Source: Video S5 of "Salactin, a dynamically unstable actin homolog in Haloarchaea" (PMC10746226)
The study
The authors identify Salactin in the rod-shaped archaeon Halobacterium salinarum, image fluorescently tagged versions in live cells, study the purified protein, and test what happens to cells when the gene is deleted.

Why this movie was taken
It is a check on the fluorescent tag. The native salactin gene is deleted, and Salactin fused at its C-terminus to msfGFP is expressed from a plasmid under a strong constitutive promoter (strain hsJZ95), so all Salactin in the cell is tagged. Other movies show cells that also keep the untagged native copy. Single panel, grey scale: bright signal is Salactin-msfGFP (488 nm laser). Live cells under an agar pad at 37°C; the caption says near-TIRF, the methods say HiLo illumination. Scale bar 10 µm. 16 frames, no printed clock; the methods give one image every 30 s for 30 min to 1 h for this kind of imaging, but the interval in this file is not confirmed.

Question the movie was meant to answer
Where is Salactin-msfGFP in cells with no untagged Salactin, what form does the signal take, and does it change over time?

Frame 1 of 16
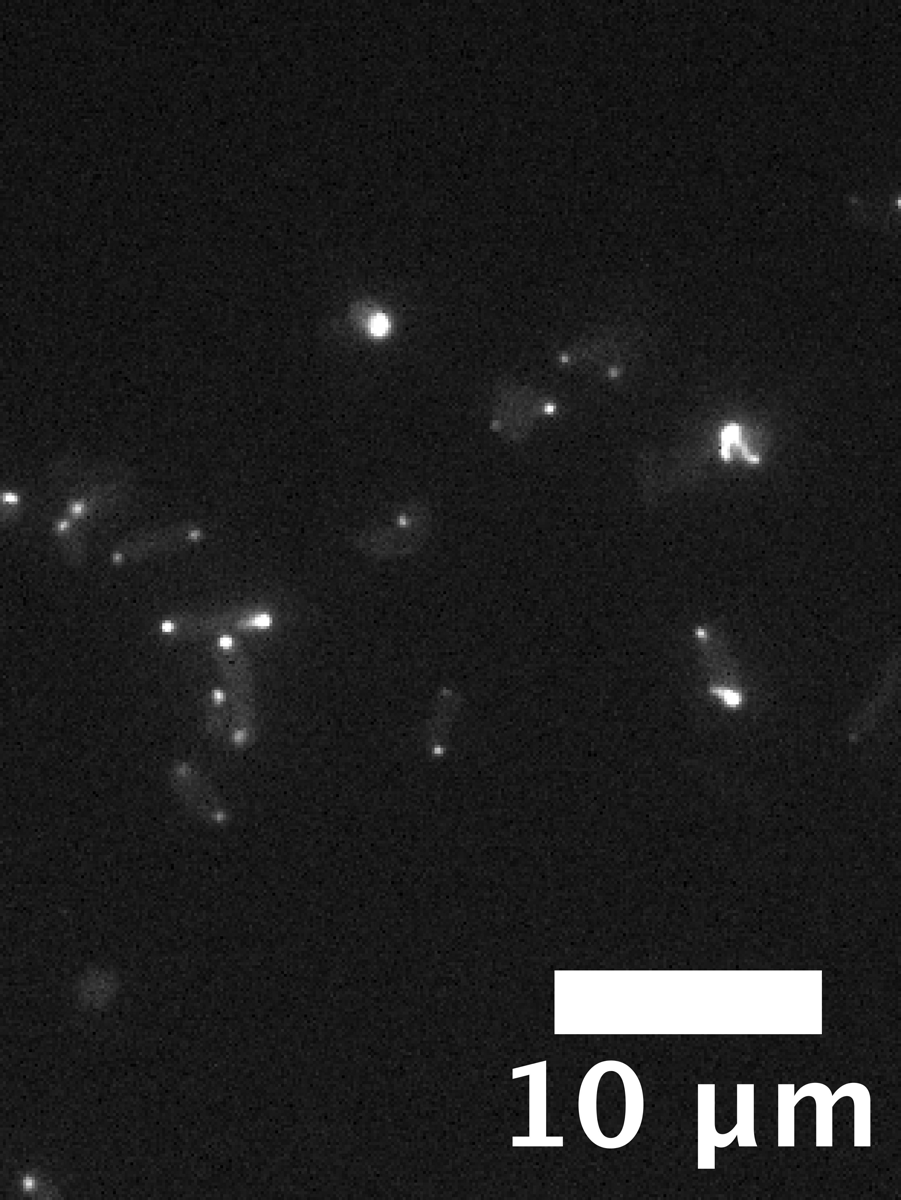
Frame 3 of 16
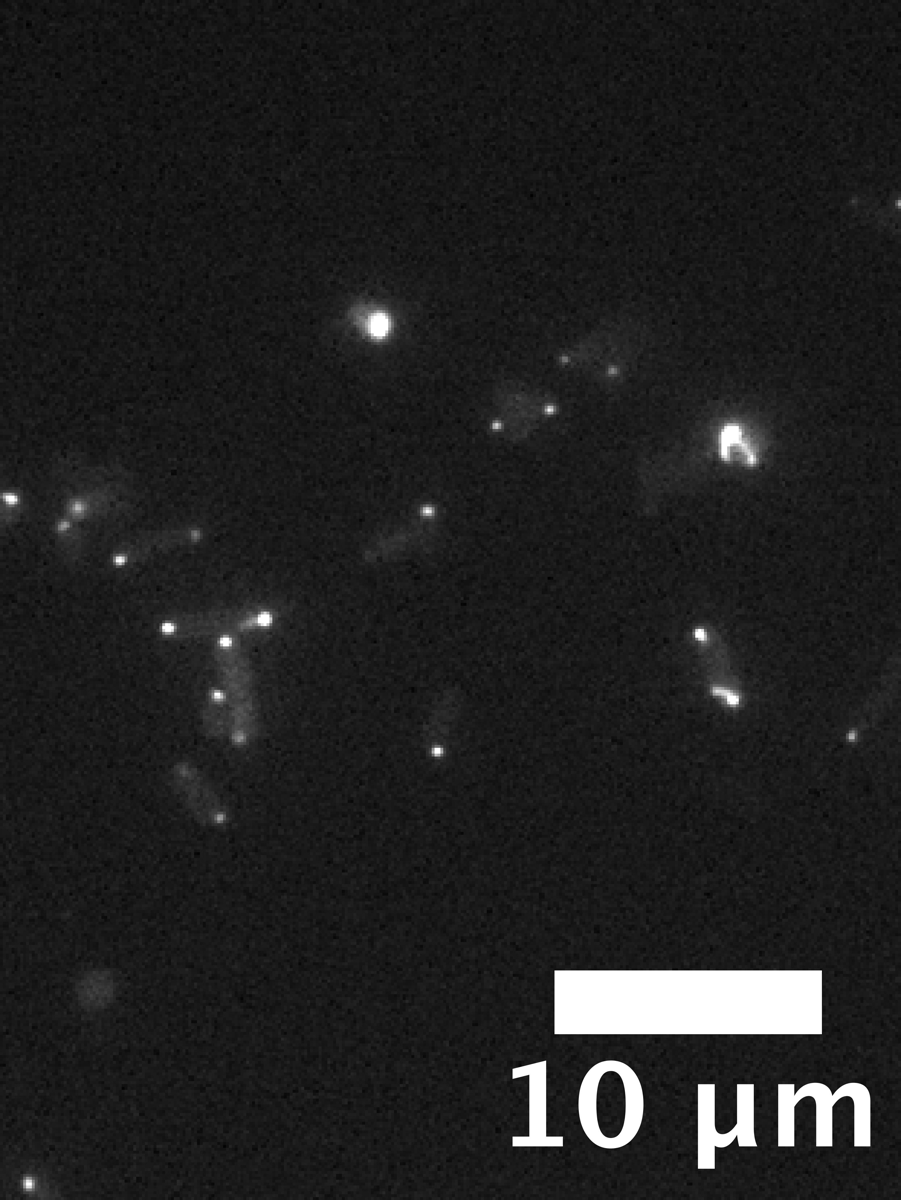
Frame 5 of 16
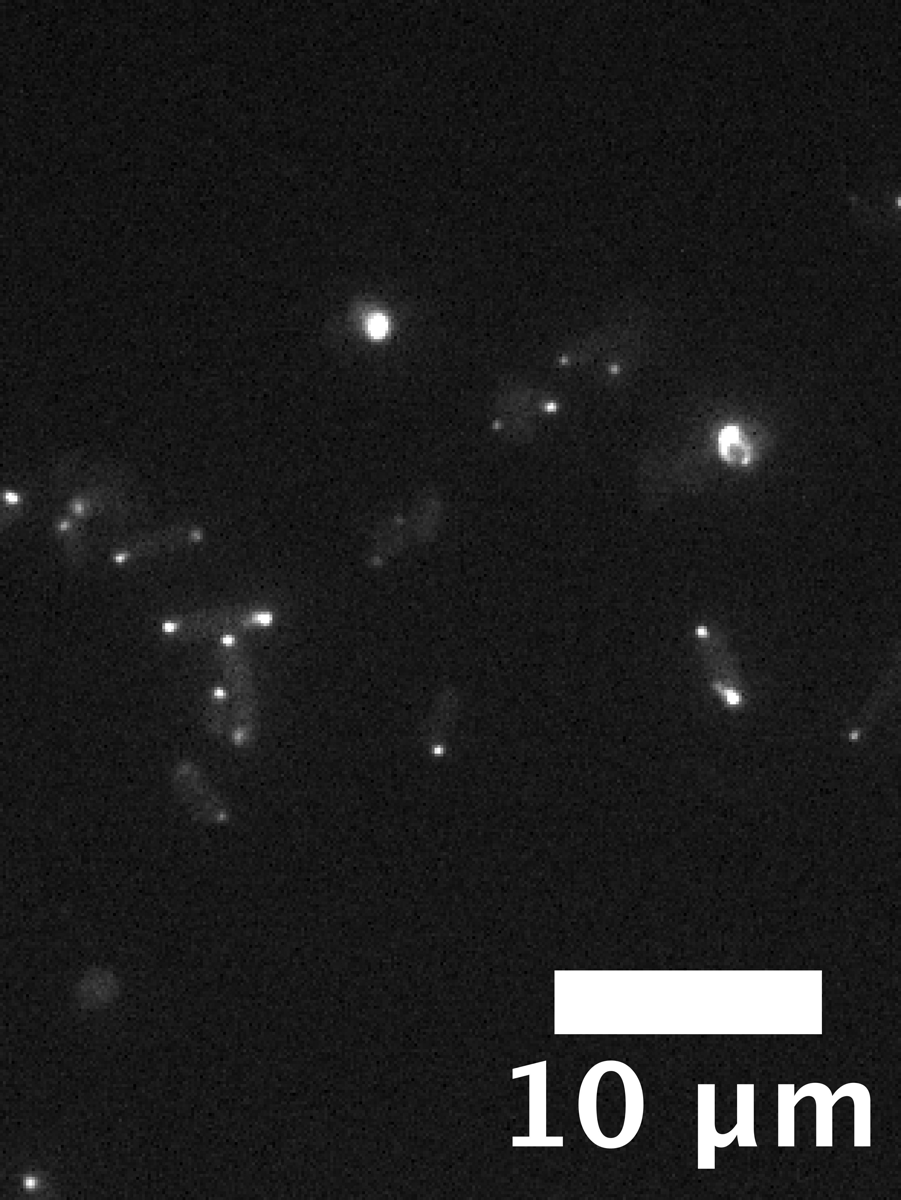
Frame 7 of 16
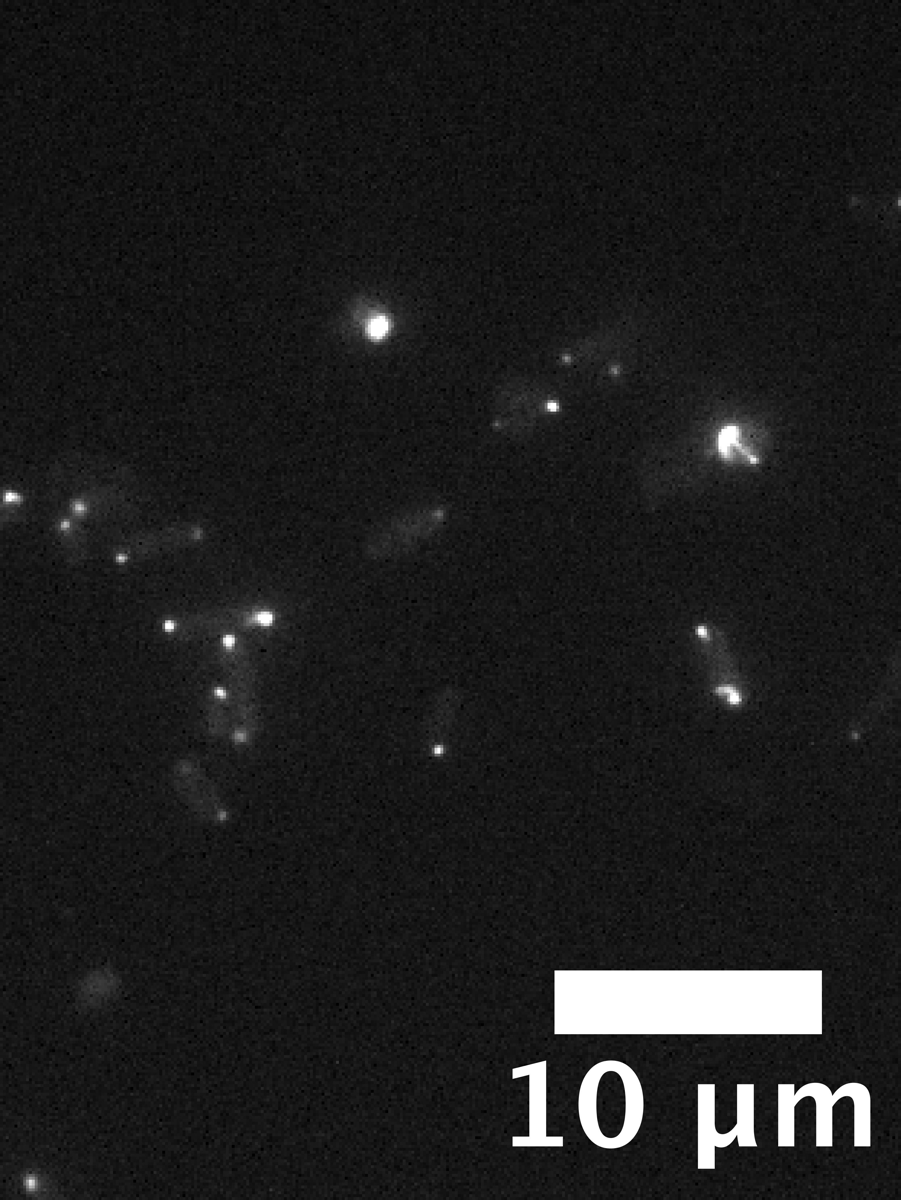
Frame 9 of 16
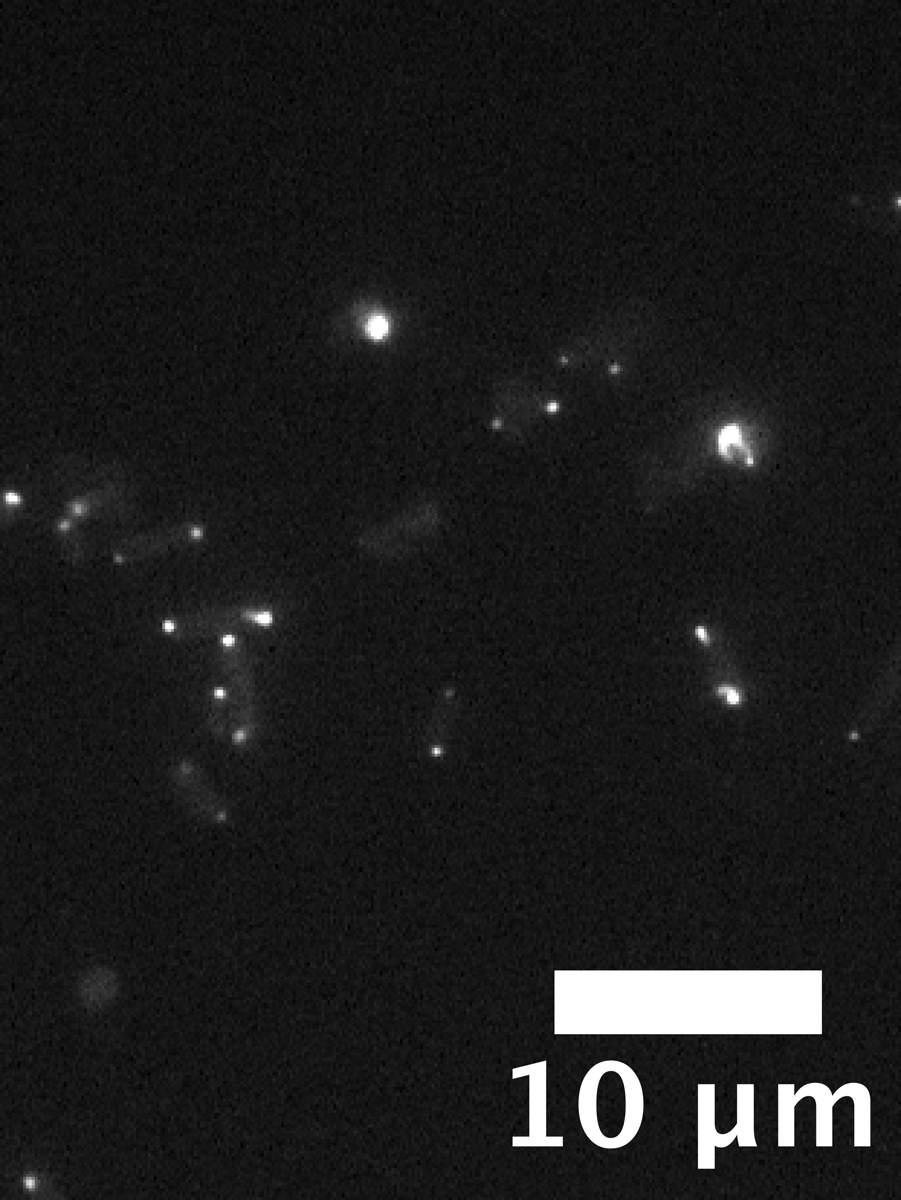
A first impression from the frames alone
A polar Salactin arm closes into a ring of about 1 µm and reopens while its base stays at the pole. Seen: a thick polar mass carries a thinner arm that curls to a near-loop (5), projects as a straight process (7), closes against the mass as a ring (11-12), reopens (13) and ends as a hook (16). Established: micrometre-scale eukaryotic actin filaments are stiff, so a tight reversible ring in a single filament would be unusual. Inference: the polymer is unusually flexible, bent by the envelope, or held at its tip by transient contact with the polar mass. The step from thick base to thin arm also suggests a bundle that frays into fewer filaments. The base may be anchored, but rotation of the whole structure is not excluded.

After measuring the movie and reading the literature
Two polar Salactin arms briefly meet, look ring-like
At the end of one archaeal cell, a bright Salactin clump carries two arms rather than one; the longer arm changes position and shape, and in one or two of 16 images taken 2 min apart it looks joined to the shorter one, so the apparent ring is more likely two arms overlapping in the image than one very flexible filament closing on itself.

What cannot be tested comes first. There is no depth information and no membrane marker, and only one field of this strain, so in-plane bending, tilt and true contact cannot be separated.

Salactin is an actin relative that grows filaments from the poles of a rod-shaped archaeon. In this strain every Salactin carries msfGFP, and the authors report filaments in 2.4% of 1061 cells, none dynamic. The first reader saw one polar arm close into a ring and reopen.

The change of shape is real. Frames are 2 min apart, drift is under 70 nm, and the saturated polar mass stays within about 0.16 µm in 16 of 16 frames while a thinner arm at its lower right moves. The closure is weaker. On background-subtracted images a loop is detected in 1 of 16 frames (11), and frame 12 is marginal; added noise abolishes the loop in at least a tenth of copies. Without background subtraction it is nearly undetectable.

The geometry needs correction. Frames 1-3 show an arch with a short stationary left spur and a longer moving right arm. The ring is the right arm meeting the spur. Later the spur fades and its end retracts 0.3 µm, but other spots also dim over frames 13-15, so this may be focus or exposure.

Two arms from one pole occur in 2 of 5 other movies, S1 and S6, in cells with native Salactin; bent or pivoting polar arms occur in 4 of 5. A compact ring occurs in 0 of 5. In the main field one more arm swings from about -8° to +40° and another pole carries a changing hook.

The best reading is two arms rooted in one mass, the longer pivoting and bending, with overlap in projection (60%, inference). Tilt is the main rival (25%): the arm is dim and blurred in frames 4, 11 and 12. Rigid rotation of the whole object is unlikely because the spur stays still. One very flexible filament is not needed, and crowded purified bundles are only gently curved. Fraying is not shown, since the base is clipped.

Fig S4C shows this object as an arrowed still, without its motion. The nearest paper opened, PMC4911067, already shows curved, closed, remodelling ParM polymers in E. coli. What is left is modest: in one field of a strain described as having no filament dynamics, three polar structures change about a fixed base. The ring itself is one cell and one or two frames.

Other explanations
1. Tilt or rotation in depth of curved, fairly stiff arms, seen in projection: 25% as the main cause. For: blur and dimming in 4, 11, 12; bright tip in 2, 7, 9, 10; a neighbouring cell wobbles. Against: the spur stays while the right arm moves, so rigid rotation of the whole is unlikely, but each arm could tilt alone.
2. One unusually flexible filament closing on itself, perhaps held at its tip: 7%. For: continuous ridge in 11-12. Against: a second leg before and after; crowded purified bundles are long and gently curved (Fig 3D).
3. Noise, glare or processing making the outline: 6%. For: a check is nearly negative; saturated neighbour; p10 = 0 with added noise. Against: detector fires in 1 of 16 frames and its median survives noise.
4. Growth and loss of polymer: 2% for the ring. Right-arm signal goes unevenly from 57k to 33k with no rise at closure, while controls also dim or fluctuate.
5. Amorphous aggregate: possible for the mass; unlikely for the thin arm.

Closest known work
Nearest opened, outside the source: PMC4911067 (passages). pSK41 ParM-YFP in live E. coli forms curved, often continuous (lemniscate) filaments that actively remodel with ParR and parC, and straight static ones alone. Same: a curved, closed-looking, moving actin-like polymer in a rod-shaped cell, seen with a fluorescent fusion. Differs: bacterial plasmid system, not pole-rooted. It also cites open-ended curved R1 ParM, AlfA and Alp7A filaments.
PMC10746226 (source, opened): same object as a still; polymers of several filaments growing from poles; no account of this motion.
Abstracts only: PMC8478941 and PMC11009352 (eukaryotic actin rings under confinement with crosslinkers); PMC8315802 (an IQGAP fragment bends actin filaments).
Left as new: movement of polar arms about a still base in one field of an archaeal strain described as showing no filament dynamics.

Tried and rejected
Drift as the cause (at most 65 nm). Loop detection without background subtraction was negative in frame 11 and marginal in 12, so the ring depends on the processing. The same detector on S1 gave many background loops; S1 was judged by eye, so the detector has no independent positive control. First noise test crashed, rerun in a check with the loop centre restricted to the area below the mass. Polar profile used a centre off the hole. Whole-cell swinging: dim body shows no matching change by eye. T-arm angles invalid in frames 4, 11, 12, 13 (wrong peak). Spur loss as a real shortening: not secured, since other spots fall over 13-15. Cell widths 0.9-1.7 µm, too scattered to test fit to the envelope. Searches for other haloarchaeal actin imaging found only the source paper.

